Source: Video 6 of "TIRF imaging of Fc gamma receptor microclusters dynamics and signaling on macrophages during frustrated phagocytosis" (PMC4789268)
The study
The authors place mouse bone marrow-derived macrophages on a glass-supported lipid bilayer that carries mobile IgG antibody (anti-biotin IgG bound to biotinylated lipid). The IgG engages the cells' Fcγ receptors, and the cell tries to engulf a flat surface it cannot take in (frustrated phagocytosis). They use this to study Fcγ receptor signalling at the contact surface.

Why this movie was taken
It shows actin together with IgG in one living cell, the same cell that is shown in Video 5 with a PI(3,4,5)P3 reporter (BtkPH). Cyan is actin (the text names the reporter lifeact-GFP); magenta is the Alexa Fluor 594-labelled IgG on the bilayer, used to follow IgG bound by Fcγ receptors. Single merged panel. TIRF microscopy, which lights only about the first 200 nm above the glass, so signal comes from the cell's underside. Imaging began about 3 min after cells were added; frames are 5 s apart, and the printed clock runs from 00:00:00 to 00:05:55. Scale bar 10 µm.

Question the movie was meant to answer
How are actin and IgG distributed at the contact surface, and how does each change over time relative to the other?

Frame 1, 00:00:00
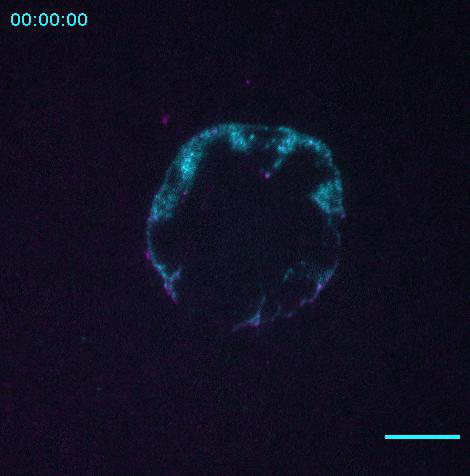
A macrophage is trying to engulf a surface it cannot enclose. Its Fcγ receptors bind the Fc ends of IgG that can slide in the bilayer, so bound IgG can cluster together with its receptors. In other work, clustered receptors are phosphorylated on their ITAMs by Src-family kinases and recruit Syk; PI3-kinase and Rho-family GTPases then drive Arp2/3-branched actin, which pushes the membrane outward over more IgG. On a particle this builds a phagocytic cup; on a flat bilayer the cup should open out into a spreading disc. Following lifeact-GFP and IgG together tests whether actin stays with the ligand clusters or separates from them. The PI(3,4,5)P3 reporter recorded in this same cell shows almost exactly the same pattern, so what is called actin here could include crosstalk, or PI3-kinase-rich membrane that coincides with actin.

About 3 min after cell addition, the macrophage has already spread to roughly 26 µm and holds its actin in a peripheral band. The band is uneven: broad, dense patches, probably branched networks, alternate with thin edge, and it is broken along one side. IgG has gathered only into small clusters, mostly at the margin, especially where actin is thin, plus one at the inner tip of an actin spur. The centre has little of either signal, so actin there is sparse or the membrane sits above the TIRF field; no central IgG accumulation has formed.

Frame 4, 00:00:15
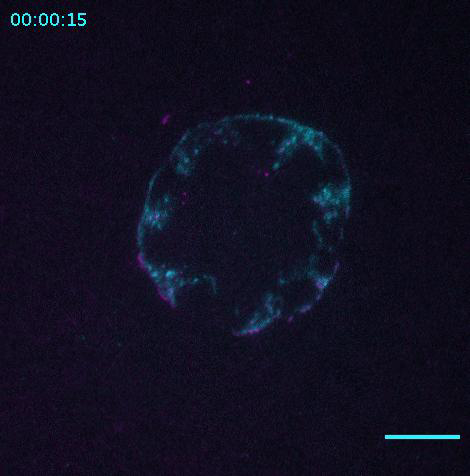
The macrophage is still spreading: along most of its margin the edge moves out by about 1 µm in 15 s, and the footprint widens to roughly 28 µm. Behind the advancing edge the actin network is being remodelled. The broad band on the upper-left flank breaks into separate, dimmer patches within 10–15 s, leaving a thin actin line at the front. Other patches persist, and a new strand extends inward near the lower-left margin, so this local loss is not simply bleaching. Probably Arp2/3-driven assembly continues at the membrane while older branches are severed and their subunits recycled, although membrane lifting out of the TIRF field could also dim patches.

IgG behaves in two ways. Clusters on the lower-left margin move outward with the edge, suggesting that receptors there carry or newly gather ligand. Two inner clusters stay in place as nearby actin withdraws, so they do not need dense actin to persist; they could also be immobile IgG on the bilayer. No flow of IgG toward the centre is visible yet.

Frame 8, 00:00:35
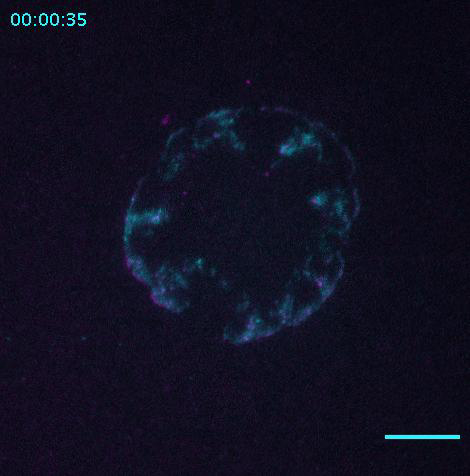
The macrophage keeps spreading, widening from about 28 to 31 µm in 20 s, and its leading edge now pulls away from the older actin networks. On the right and upper-right flanks, broad patches that had touched the margin are left 2–5 µm behind a thin advancing actin line and shrink. This supports assembly at the membrane with disassembly behind it. Actin also builds anew: a patch forms at the upper margin by 30–35 s, and on the left flank a diffuse patch condenses into a radial bar reaching the edge. Notches between advancing lobes suggest that each sector protrudes somewhat independently.

IgG now overlaps actin within several patches, including the inner end of that bar and the shrinking right-hand focus, and faintly along the edge. Probably small receptor clusters form at the margin and are left behind, sustaining local actin for a time. The two inner clusters remain fixed, as do spots outside the cell; they may be immobile bilayer IgG, or receptor-bound IgG not yet coupled to moving actin, and 20 s of stillness cannot tell these apart. No inward flow of IgG is evident.

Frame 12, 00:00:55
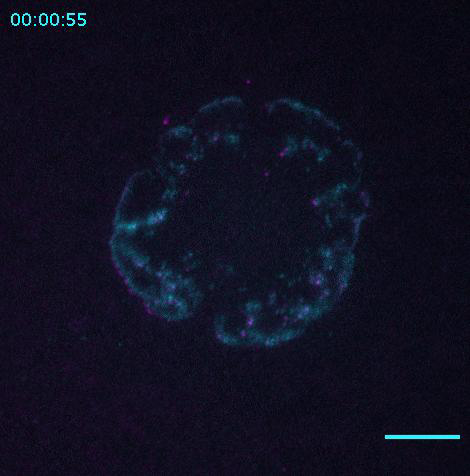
The macrophage's actin is separating into two zones: a thin arc at the advancing membrane and a broken inner ring of older networks. The cell widens from about 31 to 34 µm, mostly on its left, right and upper flanks. At the lower-left margin, one band splits into an edge arc and an inner strand. The left radial bar lengthens from both ends: its outer end follows the edge while its IgG-bearing inner end creeps about 0.5 µm toward the cell centre. Two lower lobes also grow sideways, narrowing the cleft between them from about 5 to 2 µm.

Bound IgG now begins to drift inward while the edge still moves out. Most trackable foci shift centreward by a median of about 0.2 µm in 20 s, whereas spots outside the cell stay fixed. In lymphocytes on mobile antigen, retrograde flow from edge actin assembly carries receptor microclusters in this way [PMC8318000]; the same is probably starting here, before any contraction. IgG and actin also separate in time. At the inner ends of the right and upper-right patches, IgG foci outlast thinning actin and move little. IgG still fringes the lower-left actin arc, consistent with ligand capture at the front, though sequential channel capture could exaggerate that offset.

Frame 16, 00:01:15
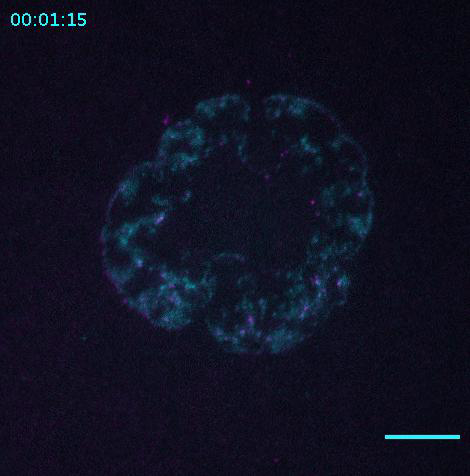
The macrophage's spreading is slowing: its footprint grows only from about 34.5 to 36 µm in 20 s. Behind much of the front, actin turns from thin arcs into broader, mottled patches, especially in the upper lobes and on the left flank. New networks are therefore assembling in recently covered membrane as well as at the edge, perhaps because newly engaged receptors signal there. The left radial bar, which had kept up with the margin, now joins a neighbouring strand in a hook about 3 µm behind the front.

From 01:10 a fine actin arc curves inward at the head of the lower cleft, and by 01:15 a fainter one extends in from the upper cleft. These could be small actin waves, or the border where raised central membrane meets the bilayer.

IgG foci keep drifting inward at roughly 0.7 µm/min, too slowly to reach the empty centre, so protrusion and inward transport run together. The right inner focus loses its adjoining actin by about 01:05 yet holds its place. The focus at the bar's tip stays put too, but its IgG brightens by nearly half as the actin around it thins, so bound ligand goes on concentrating there. IgG clusters thus outlast local actin, but for variable times.

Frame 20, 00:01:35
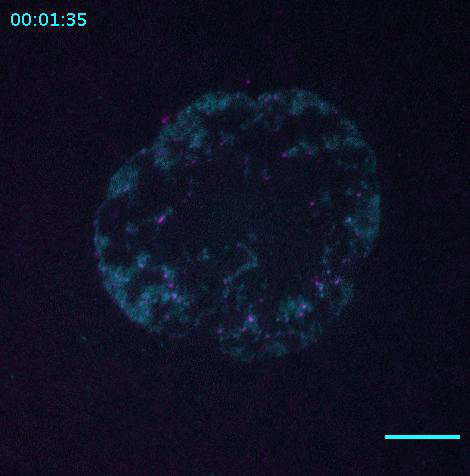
The macrophage is filling in gaps in its contact: while it spreads slowly, from about 36 to 38 µm, the two upper lobes advance sideways and meet by 01:35, leaving a shallow notch. The fine actin arc at the head of this cleft breaks up as they meet, so it may have bordered a poorly attached region. The lower arc behaves differently: it fades, a ring about 2.5 µm wide appears below it at 01:20, and by 01:35 an irregular strand lies there. This turnover fits a small actin wave or membrane making and losing contact.

Actin is shifting from inner strands to broad marginal patches on the left and upper flanks. As the old left hook thins over 20 s, IgG at its inner end brightens by about a quarter and barely moves, so receptors there keep gathering or compacting ligand after the actin peak has passed. In the lower-left lobe, IgG foci mark the inner strand while the densest actin lies outside them. Across the contact, IgG foci continue to creep centreward, by about 0.25 µm in 20 s, although the edge is still advancing. Slow retrograde flow of actin behind the front probably carries them.

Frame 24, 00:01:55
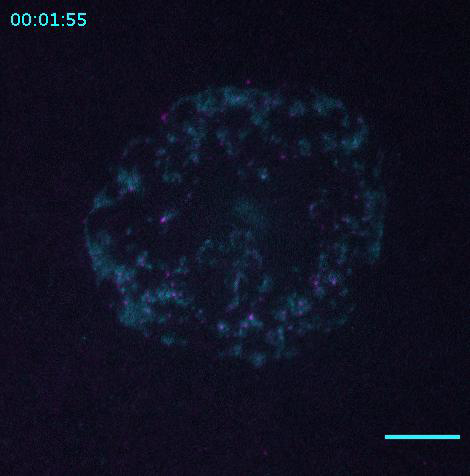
The macrophage is still spreading, from about 38 to 40 µm, but its marginal actin bands are breaking into many small, dimmer patches, and the edge becomes ragged. On the left flank, one broad patch splits in two by 01:50 as thin actin arcs advance beside it, and the dense lower-left band thins. Assembly has probably become intermittent and local, with turnover opening gaps between patches.

IgG clusters and actin remain variably coupled. An IgG focus appears at the inner edge of the splitting patch from 01:45, while the old hook loses most of its outer actin but keeps a short stub beside its bright, nearly still IgG. By 01:50 an actin punctum forms at the upper inner IgG cluster, which had earlier held its place and now shifts by about 0.4 µm; this cluster is probably engaged by receptors and triggering local assembly.

A diffuse lifeact haze appears centrally from 01:45, without matching IgG. Central membrane and cytoplasm are probably settling into the TIRF field; a loose actin network is also possible. IgG foci in every sector continue inward at about 0.8 µm/min, so the contact now spreads at its rim while its bound ligand converges.

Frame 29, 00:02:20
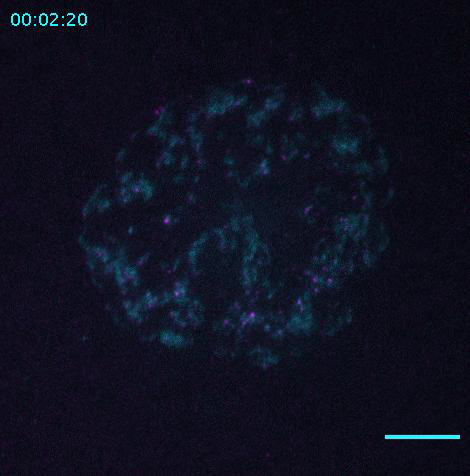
The macrophage has nearly stopped spreading, widening only from about 40 to 42 µm in 25 s, while its lower-central contact organises a coherent actin front. Broken strands there join by 02:10–02:15 into an arch about 10 µm across. Its two limbs move apart by roughly 1.5 µm each and its crown advances toward the cell centre, leaving little actin inside. This opening at about 3–4 µm/min favours an outward-travelling actin wave, with assembly at the front and disassembly behind; in frustrated phagocytosis on IgG-coated glass, actin rings of about 10 µm expand at 2.4 µm/min and clear cortical actin inside [PMC12111861]. An expanding zone of lifted membrane bordered by contact could look similar.

IgG does not line the arch, so this actin probably does not need a visible ligand cluster beneath it. IgG foci elsewhere keep moving inward, by a median of about 0.35 µm, including the old hook's focus by about 0.5 µm. It brightens with actin at 02:05 and is almost bare by 02:20, while a lower-left focus gains actin around 02:10. An IgG cluster at the upper-left margin, motionless until the edge reached it, instead moves about 1 µm outward, so receptors there probably hold it to protruding membrane.

The central lifeact haze fades by about 02:10, so the earlier suggestion of settling membrane describes, at most, a transient contact. IgG still shows no central accumulation.

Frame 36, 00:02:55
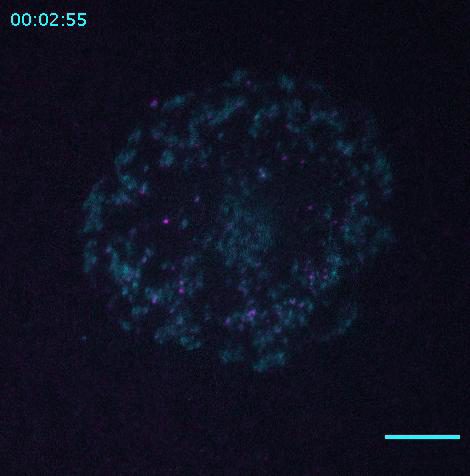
The macrophage's central actin changes form: the arch does not keep travelling outward but dissolves where it is. Its left limb breaks up by 02:30, while a diffuse lifeact patch spreads around the crown and right limb, fills to about 8–9 µm by 02:40–02:45, then becomes dimmer and mottled. This weakens my earlier reading of the arch as an outward-travelling wave. Probably either a loose cortical mesh is replacing the front, or central membrane is settling back into the TIRF field. IgG does not gather beneath it.

Spreading has stopped across the width (about 42 µm), though the upper edge still advances 1–2 µm. Marginal actin remains in short-lived patches: one on the lower-right flank thickens around 02:40–02:45, then thins to an arc by 02:55.

With spreading over, IgG converges faster: nearly all trackable foci move centreward, by a median of about 0.6 µm in 35 s, or 1 µm/min. Probably retrograde flow continues while protrusion no longer offsets it. Coupling is uneven. An upper-left edge cluster is carried outward by about 1.2 µm, whereas the old hook's bright focus stays almost fixed as its small neighbouring actin punctum appears to drift 1 µm away toward the centre, so that focus is only loosely held by the moving actin.

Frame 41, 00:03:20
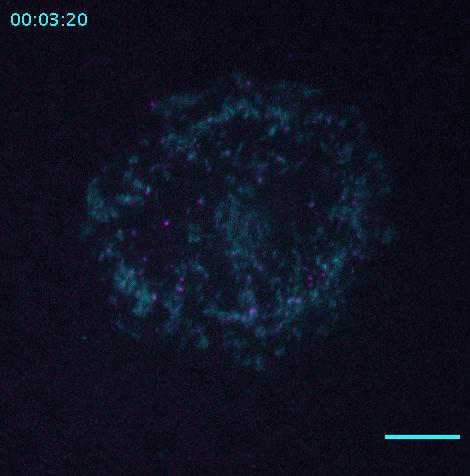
The macrophage has stopped spreading, holding at about 42 µm across while its lower-right margin falls back by about 1 µm, and is shifting its actin from the margin into a patchy inner ring. Along the upper side, scattered patches join by 03:10–03:20 into an arc a few micrometres inside the edge, while many marginal patches dim and the lower-right edge arc is lost. Edge assembly has probably weakened while actin is rebuilt further in. Contraction by myosin could help gather the ring, but most patches turn over too fast to show inward movement.

Actin can also regrow at older IgG: by 03:10–03:15 strands extend inward and sideways from a slowly moving lower focus. The hook's bright focus stays bare, while the punctum beside it breaks up into a loose patch nearer the centre.

IgG foci on all flanks still converge, by a median of about 0.25 µm in 25 s and up to about 0.6 µm, so this is a general, slow centripetal flow rather than the movement of a few clusters. The upper-left edge cluster, until now carried outward, turns back by 03:15–03:20. The central lifeact patch persists without IgG beneath it, so it is not a ligand-rich centre.

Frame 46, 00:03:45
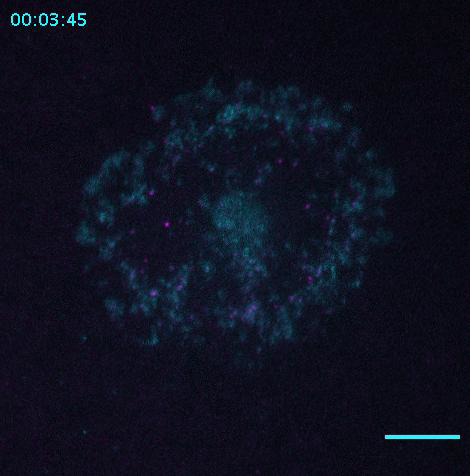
The macrophage is no longer gaining area, but its contact is separating into a central lifeact patch, an actin-poor zone and a patchy outer belt. The central patch becomes more compact and brighter, about 7 µm across, while strands around it fade, especially above. Its diffuse texture and lack of IgG suggest cell body and loose cortex settling near the bilayer rather than receptor-driven assembly.

The outer belt still turns over quickly. The upper inner arc fragments, and a small actin ring at its left end appears by 03:25–03:30, then breaks up. Fresh actin patches form along the left and right margins, so the earlier margin-to-inner-ring shift was incomplete. The lowest margin loses its actin after 03:35, perhaps by local retraction or lifting.

Every well-tracked IgG cluster shifts inward, by about 0.1–0.55 µm (median 0.25 µm), while the hook's focus hardly moves. These converging directions argue against stage drift and continue the slow transport seen earlier, probably by actin flow with help from edge retraction. No central IgG cluster has formed.

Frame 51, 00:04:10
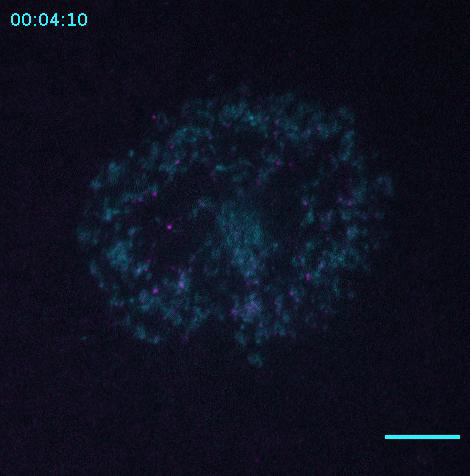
The macrophage's upper side now retracts while its IgG goes on moving inward. The upper actin boundary withdraws a little over 1 µm, while the width stays near 42 µm. IgG clusters on the left, right, upper and lower flanks converge by roughly 0.1–0.5 µm in 25 s, about the same pace as during spreading, and the upper-left edge cluster by about 1.2 µm. A spot outside the cell stays fixed, so this is not stage drift. Even the hook's bright focus creeps about 0.4 µm centreward, so it is not immobile bilayer IgG. Because convergence began before the margin withdrew, retrograde actin flow is the likelier main cause, with myosin contraction or edge retraction perhaps adding to it now.

Actin patches turn over faster than the clusters move. One thickens on the lower-left flank by 04:00, and others appear in the formerly sparse zone above the centre. In a nearby radial strand, two IgG spots seem to merge around 04:00 with actin still around them. The central lifeact patch narrows and loses its upper part but keeps its brightness, so part of that contact has loosened, and no IgG has gathered there.

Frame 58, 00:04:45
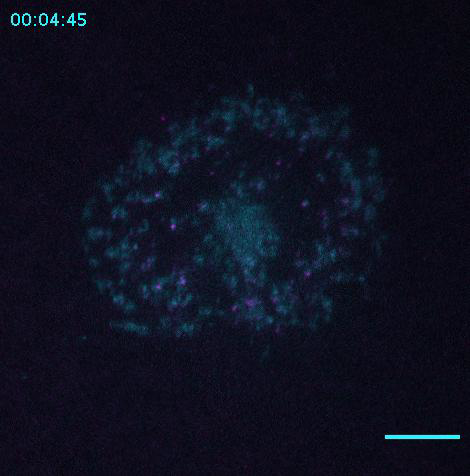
The macrophage is now contracting, most along its lower and upper margins, which withdraw by about 1.5 µm, and more slightly on both sides, where its footprint narrows from about 42 to 40 µm; IgG keeps creeping inward. Clusters on the left and lower flanks shift centreward by about 0.4–0.8 µm and the upper-left edge cluster by about 1.2 µm, while a spot outside the cell stays fixed. Two foci on the upper and right inner side hardly move, so transport is uneven, probably reflecting local coupling to actin flow or edge retraction.

Actin clears from the zone above the centre by about 04:30, leaving IgG foci behind. The hook's focus, largely bare since 02:20, regains an actin punctum from about 04:30. Its receptors may therefore still signal intermittently, although a passing patch could look the same.

The central lifeact patch refills and broadens to about 8 µm by 04:45, so its loosening at 04:10 was temporary. It gathers no bright IgG cluster, which still favours cell body or cortex approaching the bilayer. Marginal actin persists, with a thin lower-left arc forming and then breaking up, so retraction has not ended edge assembly.

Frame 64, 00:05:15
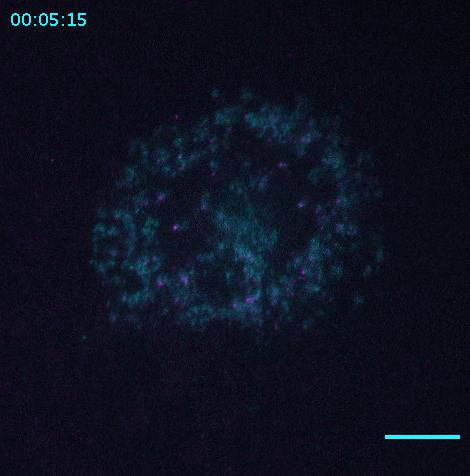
The macrophage is drawing its contact inward, and IgG convergence continues around the whole cell. The footprint narrows slightly, from about 40 to 39 µm, as the lower-left arc breaks up after 05:05 and actin thins along the right margin. IgG clusters on several flanks move centreward by about 0.3–0.6 µm, including the right inner focus that hardly moved before, while the upper focus still moves little. The upper-left edge cluster travels about 1.9 µm, mostly in one quick slip along the margin, with only about 0.9 µm of it centreward, while a spot outside the cell stays fixed. Retrograde actin flow or membrane retraction probably pulls receptor–IgG complexes, and the slip suggests a tether or edge fold giving way.

Actin reorganises faster than IgG moves. The central lifeact patch dims and loses its compact shape by 05:10–05:15, again without gathering bright IgG. Below it, strands and the lower band partly surround an actin-poor zone about 7 µm across, perhaps a new wave or locally lifted membrane. The hook's focus still has an actin punctum on its centreward side, so that association has lasted beyond a brief flare, although the two are offset rather than superimposed.

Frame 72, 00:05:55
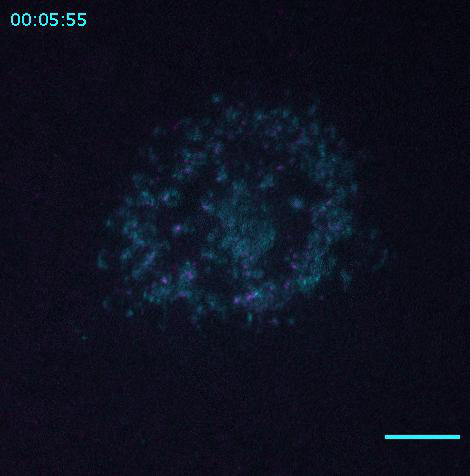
The macrophage is contracting its contact further, drawing in both its actin belt and its IgG clusters. The dense belt narrows from about 38 to 34 µm, mainly on the right flank, leaving a few thin actin arcs outside it that may mark lagging edge membrane. IgG clusters around the cell move about 0.3–1.1 µm centreward in 40 s, with 1.3–1.4 µm at the upper-left edge and lower right, while the spot outside stays fixed. The hook's focus moves only about 0.3 µm. Actomyosin contraction and retrograde flow probably pull receptor–IgG complexes, with uneven coupling.

Actin can still assemble at old clusters: by 05:50 the right inner and left foci, earlier poor in actin, carry distinct puncta, suggesting renewed receptor signalling. The central lifeact patch rounds up to about 8 µm and its strand to the lower band breaks up; only a few faint IgG foci lie at its lower border.

By the end, IgG persists as slowly converging clusters while actin patches come and go within tens of seconds. Individual clusters gain and lose actin, yet most still sit where actin is locally dense. The brightest IgG remains in the lower belt, and no dense central IgG accumulation has formed.

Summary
The macrophage used Fcγ receptors to grip mobile IgG and, probably through receptor-driven branched actin, spread over a surface it could not enclose. Its footprint widened from about 26 µm (00:00:00) to 36 µm (00:01:15) as thin actin fronts advanced and older networks behind them broke up. Lobes met around 00:01:35, and spreading plateaued near 42 µm by 00:02:20. Meanwhile the continuous band became a belt of short-lived patches. A central actin arch formed around 00:02:15 and gave way to a diffuse patch, probably loose cortex or cell body near the bilayer.

IgG clusters crept inward from about 00:00:40, while the edge was still advancing, and kept a median of 0.6–1 µm/min to the end. Inward transport therefore began long before the margins withdrew (lower margin from about 00:03:20, upper by 00:04:10) and the dense belt narrowed to about 34 µm (00:05:55). Retrograde actin flow probably pulled the receptor–IgG complexes, with contraction adding later. Coupling was uneven: the hook's focus moved only about 2.5 µm between 00:01:15 and 00:05:55.

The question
The movie answers this partly. Actin begins as an uneven peripheral band (00:00:00), fragments into patches across a broad outer belt (00:01:15–00:02:20), then contracts with that belt while a diffuse central patch builds up. IgG forms small clusters, at first marginal, then left behind in the belt; the typical distance of brighter foci from the centre falls from about 14 µm (00:00:55) to 9 µm (00:05:55). The actin pattern is largely replaced in 10–20 s, whereas IgG clusters persist for minutes. IgG foci nevertheless sit mostly in locally dense actin throughout, although single foci lose and regain it. At the hook, IgG roughly doubled in brightness from 00:00:55 to 00:02:55 as nearby actin fell to a third, so ligand compaction can outlast the actin burst. No dense central IgG accumulation forms here, although the Syk movie of another cell shows one by about 00:04:00. The main limit is identity: the PI(3,4,5)P3 reporter movie of this cell shows nearly the same image as the actin channel at every time sampled (correlation 0.98–0.99), so actin cannot be separated from PI(3,4,5)P3 or crosstalk. The missed first 3 min and uncalibrated intensities limit it further.

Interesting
1. An IgG spot outside the cell stayed put as the upper-left edge reached it (00:01:15–00:01:45). It then moved about 3 µm outward (by 00:03:05) and more than 4 µm back inward (00:05:55). Receptors may have coupled it to protruding, then retracting, membrane; another outside spot, at the upper margin, did not move when the edge arrived. Moderately sure; track such spots with receptor-blocked cells or IgG lacking Fc.

2. Actin puncta reappeared at older, nearly bare IgG clusters (the hook's focus from 00:04:30; right and left inner foci by 00:05:50). Across the movie, most IgG foci lie in the top quarter of actin intensity within about 3 µm, so chance overlap is unlikely in general, though not for each punctum. Receptors may signal in repeated bursts. Moderate confidence; image a Syk reporter with actin and add a Syk inhibitor.

3. The central lifeact patch rose many-fold from about 00:01:45 to 00:03:45, with a transient haze first, then varied only modestly (00:04:10, 00:04:45, 00:05:15) without gathering bright IgG. The PI(3,4,5)P3 reporter rises there equally, which favours cell body or membrane approaching the bilayer over a purely actin structure. Sure of the rise, unsure of cause; add a membrane dye with interference microscopy, and inhibit Arp2/3.

